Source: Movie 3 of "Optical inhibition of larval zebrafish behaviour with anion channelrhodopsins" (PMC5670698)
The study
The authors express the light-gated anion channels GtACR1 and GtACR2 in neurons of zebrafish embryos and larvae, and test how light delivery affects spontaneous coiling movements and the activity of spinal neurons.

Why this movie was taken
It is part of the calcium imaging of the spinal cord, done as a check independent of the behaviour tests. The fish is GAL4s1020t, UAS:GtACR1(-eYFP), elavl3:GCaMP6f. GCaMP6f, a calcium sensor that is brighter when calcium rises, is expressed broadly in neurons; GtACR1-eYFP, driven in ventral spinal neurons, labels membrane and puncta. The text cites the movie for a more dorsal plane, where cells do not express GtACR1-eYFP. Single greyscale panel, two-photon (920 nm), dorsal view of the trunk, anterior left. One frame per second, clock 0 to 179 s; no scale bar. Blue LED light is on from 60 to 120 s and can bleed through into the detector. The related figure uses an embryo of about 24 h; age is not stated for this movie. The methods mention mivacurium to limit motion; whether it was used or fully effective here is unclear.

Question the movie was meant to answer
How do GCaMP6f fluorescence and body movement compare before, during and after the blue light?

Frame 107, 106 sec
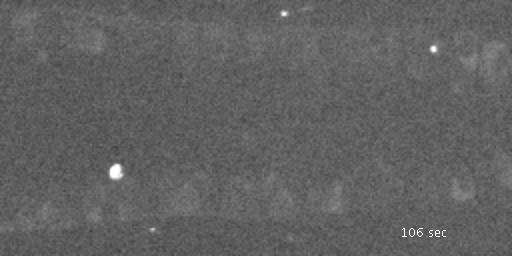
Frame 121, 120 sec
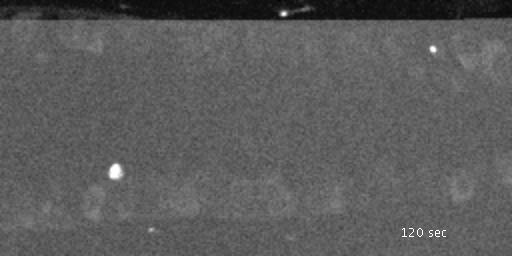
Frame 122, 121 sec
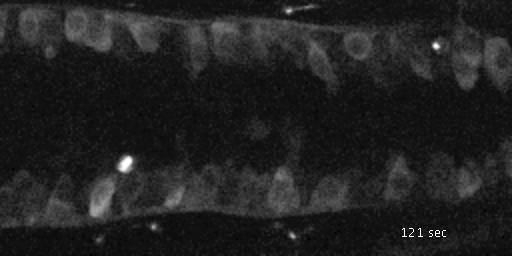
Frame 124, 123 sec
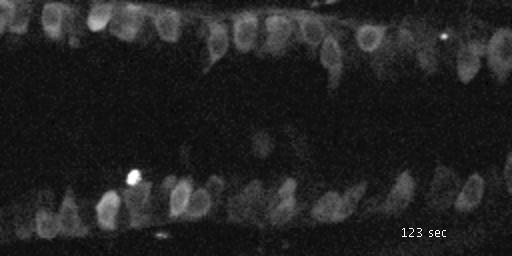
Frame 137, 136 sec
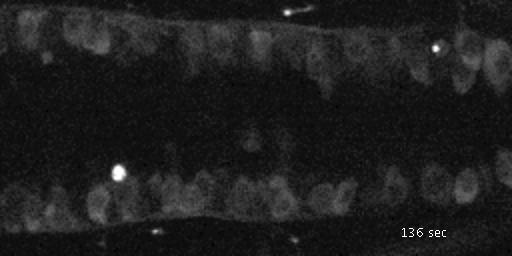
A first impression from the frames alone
Movement and dorsal calcium may resume within about half a second of light-off. At 120 s the neuron beside the compact body is faint. Leaked light vanishes only in the last strip of that scan, at the opposite column's lateral edge, so the compact body's side is scanned early in the next frame. In that frame (121 s) the compact body is already displaced and stretched, and the neuron and a small cell caudal to it are already bright. If the scan fills the one-second frame, release took roughly 0.3 to 0.5 s (inference). That is tighter than the one-second limit in the notes. It suits an upstream drive held just below threshold or a rebound triggered by channel closure better than a slow network restart. A burst due by chance at that moment is also possible.

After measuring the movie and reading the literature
Fish embryos twitch within a second of release
When the light that silences their spinal cord goes off, zebrafish embryos begin to twitch within a second (15 of 15 in one movie), an effect the source paper already reports without giving the sub-second delay.

Embryonic zebrafish coil spontaneously, and light on GtACR1 stops this. The question was whether movement and dorsal calcium return within about half a second of light-off, and whether that is more than a lucky burst. Three deciding tests could not be run: repeated pulses in this fish, scan metadata, and anything that separates rebound from released drive.

The movement is real. Leaked light ends at row ~19 of the 120 s frame. The scan runs bottom to top: besides the edge, several ordinary coils appear first in the top rows and only a frame later at the bottom. The fish was still as the light went off; in the next scan the compact body has moved about 13 px against a jitter near 0.1 px. The first-scanned rows have hardly moved and later ones fully, which suggests that the coil was starting. The delay is 0.2-0.3 of a scan plus unreported dead time.

The calcium change is overstated. Leaked light compresses dim signals 2.5-4 fold, so the neuron's 'faint' look is mostly display. Against its own quiet dark level it rises 1.6-1.8 fold, much as at 34 and 57 s. Its brightness also follows movement direction, so a focus shift may contribute; rises with little displacement and slow decay favour calcium.

One release cannot exclude chance (5-12%). The behaviour movies can. In Movie 1, 15 of 15 expressing embryos start 0.3-0.9 s after light-off, at a resolution nearer 0.2 s; chance would give 18-27%. In Movie 2, 2 of 13 quiet siblings start within a second. A background leak step confirms the light-off frame. Prompt, channel-dependent release is well supported for these 15 embryos and one pulse.

The mechanism is open. Chloride-loaded rebound, the authors' view, and release of persisting drive predict the same here. Three brief in-light transients in one neuron of seven regions favour persisting drive slightly; the silence of the other six speaks against it. GtACR2 in green light, inhibited without a clear offset response, leans towards rebound.

None of this is a new phenomenon. The source paper plots the rise in this very field, shows the movement peak at offset and argues against startle. A later study with the same driver reports a synchronised restart. What is added is the sub-second delay and a caution about leaked-light frames. Fast line scans or motor nerve recording over repeated pulses of varied length would decide the rest.

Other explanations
1. Chance burst. For: the fish coiled every 4-18 s before light, so ~5-12% for a 0.4-1 s window in Movie 3 alone. Against: 15/15 in Movie 1. About 5%.

2. Startle to darkness, independent of the channel. Against: siblings 2/13; no offset rise in controls in Figs 3 and 4. About 3%.

3. Slow network restart over seconds. Against: 0.3-0.9 s latencies. For: calcium keeps building to 124-125 s. Under 5% for movement onset.

4. Focus or display artefact behind the first-frame calcium jump. Display: shown to make up most of the raw jump. Focus: brightness follows movement direction, so about 20% that the remaining first-frame rise is mainly focus. Against: rises with little displacement at 39 and 139 s, and brightness outlasts movement. The displacement itself is not affected.

5. Opposite scan direction. Rejected by two independent tests.

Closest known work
PMC5670698 (source, opened): same channel, driver and movies; light offset triggers coiling and calcium. It lacks the sub-second delay.

PMC7170653 (eLife 2020, opened): nearest other paper. Same 1020 driver, GtACR1/2, 24-27 hpf, 50 fps. It reports a 'synchronised restart at light offset', citing Warp et al. 2012 and the source paper, and movements in the first 1-2 s after light onset. Coil rate is in 2 s bins; no offset latency in the passages read; behaviour only.

Warp et al. 2012: known only through that citation, not opened.

PMC6584069 (title and opening only): rebound offset responses in mouse auditory neurons; general analogy.

Left as new: a delay of 0.3-0.9 s in 15 of 15 embryos of one movie, and a caution about contrast in leaked-light frames.

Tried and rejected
Raw brightness jump between 120 and 121 s as a calcium measure: rejected, contrast is compressed 2.5-4x in light. First compact-body tracker: the box cut the object and it sometimes jumped to the neuron; replaced by a larger box and read only where it stayed on the object. Dead time from motion continuity: not obtainable. Light timing in Movie 1 from a near-saturated corner failed; a darker region worked. A 0.1 s resolution for Movie 1: withdrawn, nearer 0.2 s. Comparing the delay with channel closing time: dropped, the closing times seen in the eLife paper were not clearly for GtACR1. Excluding focus as a cause of the neuron's rise: not achieved. Searches did not return Warp et al..

